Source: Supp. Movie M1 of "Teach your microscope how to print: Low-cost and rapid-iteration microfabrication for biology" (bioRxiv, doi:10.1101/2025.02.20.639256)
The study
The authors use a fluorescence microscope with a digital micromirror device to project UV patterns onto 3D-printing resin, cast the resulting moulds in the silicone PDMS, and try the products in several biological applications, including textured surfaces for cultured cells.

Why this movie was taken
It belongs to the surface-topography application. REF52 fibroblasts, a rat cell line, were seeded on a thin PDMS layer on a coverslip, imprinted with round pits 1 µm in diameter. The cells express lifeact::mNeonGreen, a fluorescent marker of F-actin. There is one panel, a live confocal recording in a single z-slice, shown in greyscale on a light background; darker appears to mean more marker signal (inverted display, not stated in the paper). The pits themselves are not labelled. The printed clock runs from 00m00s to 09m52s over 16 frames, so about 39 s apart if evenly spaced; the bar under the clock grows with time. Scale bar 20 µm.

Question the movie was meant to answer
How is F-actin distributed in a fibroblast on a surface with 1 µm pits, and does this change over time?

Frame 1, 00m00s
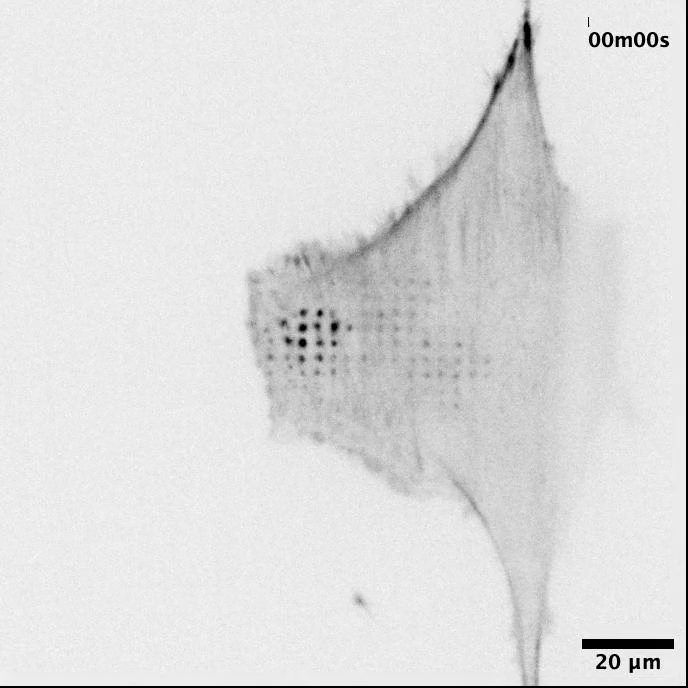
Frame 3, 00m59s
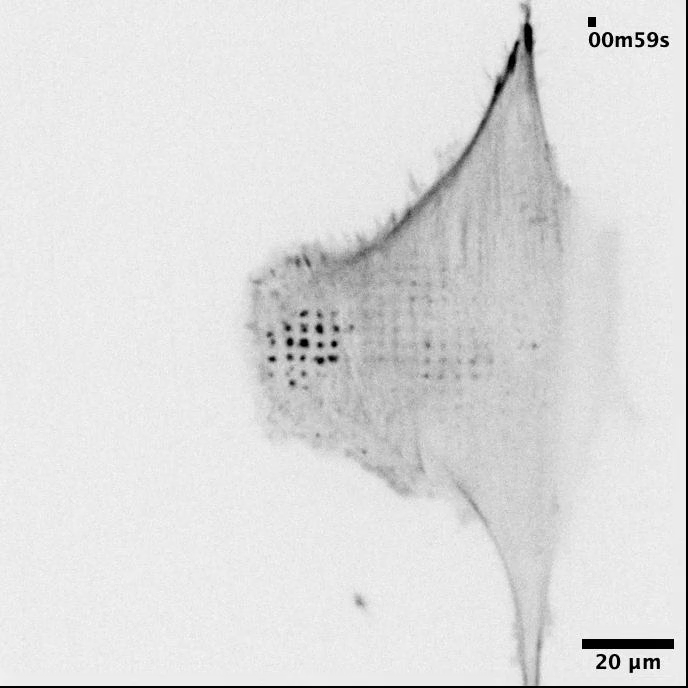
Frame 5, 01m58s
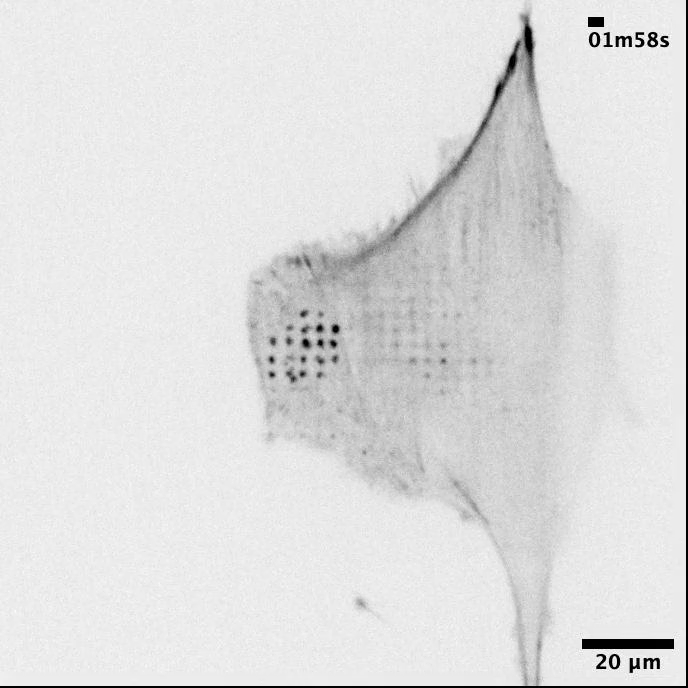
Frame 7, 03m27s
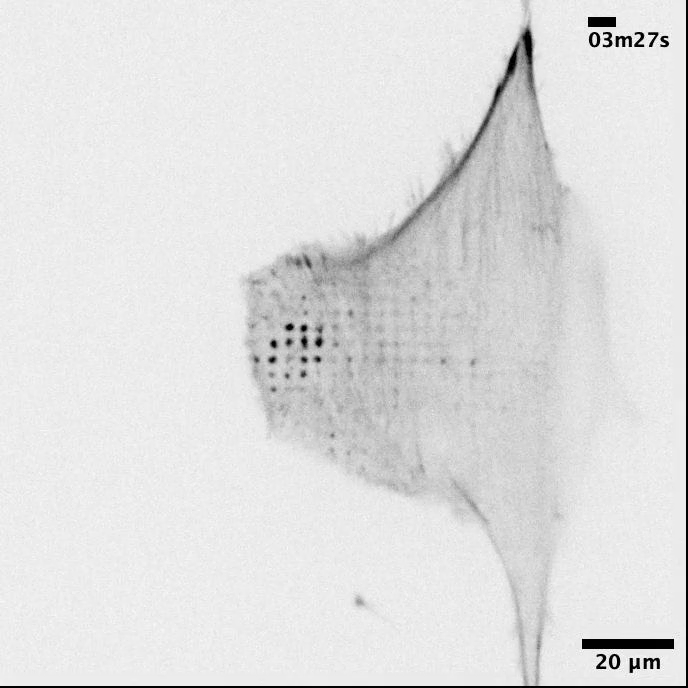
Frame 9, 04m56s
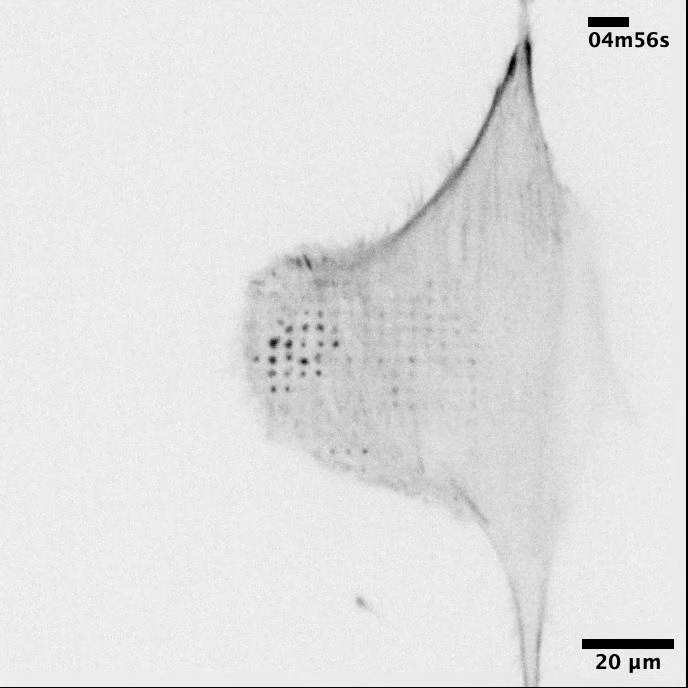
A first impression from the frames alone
Nominally identical pits show very different occupancy times, from under a minute to nearly the whole movie. Seen: an inner-border site fills and empties between 00m00s and 00m59s. The second column's top strong site is loaded in nearly every frame, and the one just below it empties by 08m23s, refills by 09m23s and fades again by 09m52s. Established: podosomes in other cells last minutes and fluctuate, whereas endocytic or curvature-triggered actin bursts last tens of seconds. Inference: there may be two kinds of structure, or one excitable structure near a threshold between bursting and sustained states.

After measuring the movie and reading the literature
Central pits hold actin longer than edge pits
In one fibroblast on a grid of tiny pits, some pits hold a bright actin spot for almost the whole ten minutes and others only briefly; the long-lasting ones sit together in the middle of the bright patch and the brief ones at its rim, and the movie gives no good evidence for two kinds of structure, though it is too slow to rule them out.

A fibroblast lying on a grid of 1 um pits gathers F-actin at pits in one patch behind its leading edge. The first reader noticed that some pits stay bright for the whole movie while others light briefly, and asked whether two structures, or one excitable one, are present. That needs second-scale imaging, a pit image, adhesion and endocytic markers and more cells; none exists here.

The spread itself is real in this one cell. I fitted the grid (3.4 um pitch), measured each pit against its surroundings and corrected a twofold bleach. Of 64 pits, 32 were ever loaded, 10 for at least 14 of 16 frames and 9 for one to three. Off-grid controls pass the threshold 0.45% of the time. The counts move with threshold and bleach correction. Of the named sites, the inner-border pit was already half loaded at 00:00 and stayed above threshold to 01:28, and the pit said to empty at 08:23 only dims.

Two structures are not supported: two-component lifetimes win at one of three thresholds. Instead the ten long pits form one block and the brief ones lie around it. Occupancy falls with distance from the centre (Spearman -0.84), well beyond shuffled pits. Within 1.6 pitches of the centre, pits switched off in 3 of 107 steps, all three over the longer 59 s gaps, against 18 of 63 beyond 2.2 pitches. One on/off process with position-dependent rates reproduces the episode counts and most, not all, held-out counts.

Several results limit this. Distance from the cell edge predicts occupancy poorly. A moving patch fits hardly better than a fixed one, and pit identity beyond position is borderline (p=0.07), though large scattered pit effects would have been detected. So 'where in the patch' is seen; a cell-made zone is inferred, and clustered differences in depth or coating are not excluded. Two structures segregated between centre and rim, or long pits made of short bursts, also remain possible. Whether the spots are podosomes is untested.

The paper reports actin-rich protrusions into pits and shows stills with line profiles; I found no per-pit timing. The nearest paper opened reports macrophage podosomes with broad lifetimes, about 10 min on average, and oscillating actin; dendritic-cell podosomes oscillate over minutes, and theory expects imposed curvature to prolong such protrusions. What is left as new is the centre-to-rim ordering of pit occupancy in one cell. Interest is modest.

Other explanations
(1) Two kinds of structure: about 8%. For: at threshold 45 two exponentials beat one (AIC 109.7 v 119.1). Against: at 30 and 60 the gain is under 2 AIC and BIC prefers one; a Weibull does nearly as well. Not excluded: two kinds segregated to centre and rim would look the same, and 30 s sampling cannot resolve tens-of-seconds bursts.
(2) Fixed pit differences: about 20% as main cause. For: about 40% of variance left after the moving envelope is between pits; a pit effect beyond position is borderline, p=0.07. Against: large scattered pit effects should have been detected (simulated power 78% for sd 1.5 logits, 100% for sd 3). Spatially clustered differences are not excluded.
(3) Excitable unit near threshold: untested, and not exclusive of the position account. Neighbours' changes are nearly uncorrelated (r=0.06, 555 pairs of changes), so no spread is seen between pits.
(4) Measurement: about 7% as main cause. Bleaching, clipping, frame 1, missing frames and threshold fix many exact durations, but centre and rim differ within the same frames.
(5) Long pits as chains of unrelated bursts: cannot be excluded.

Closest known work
Nearest opened: PMC5802837 (passages): macrophage podosomes on flat surfaces, control lifetime 9.9 +/- 0.6 min with a plotted distribution; lifeact intensity oscillates at 20 s sampling. Same: broad lifetimes, flicker within long-lived actin spots. Differs: cell type, no pits. Left as new: only the per-pit occupancy, and its centre-to-rim order, in one REF52 cell on 1 um pits.
PMC10202956 (passages): dendritic-cell podosomes oscillate about every 5-8 min, neighbours correlated; no pits. Here neighbours' changes are nearly uncorrelated, but pits are 3.4 um apart, so spacing may explain it.
PMC7140849 (passages): theory; longer-lived protrusions where tip curvature is maintained; cites podosomes along grooves and on rough surfaces. No occupancy data.
PMC6800454 (passages): NIH 3T3 fibroblasts form podosomes on fluid RGD membranes; no topography.
PMC3280177 (passages): REF52 podosomes or rosettes more frequent after SM22 depletion, though only the increase in peripheral actin bands was significant.
PMC9329332 (abstract only): regular podosome arrays on IgG micropatterns.
The cited work on podosomes along grooves was not opened, so the search is incomplete.

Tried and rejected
Two dwell classes: preferred at one threshold only. Homogeneous fluctuation without position: 0-4 long pits at 75 s memory and up to 6.5 at 150 s, observed 10. State-only Markov: 1-7 long pits. Moving mean without state memory: 1-5 long pits at 75 s, 1-7 at 150 s. Randomly placed site effects: 1-7.5. Distance from the cell edge as the driver: weak. The need for a moving rather than fixed patch: not established. Raw 30 s autocorrelation (0.74) mostly reflects slow entry and exit; after detrending 0.14-0.29, but removing a quadratic from 16 points itself pulls correlations down, so equal flicker times in long and short pits are suggestive only. Debris-based drift failed. One late search was refused (no quota).

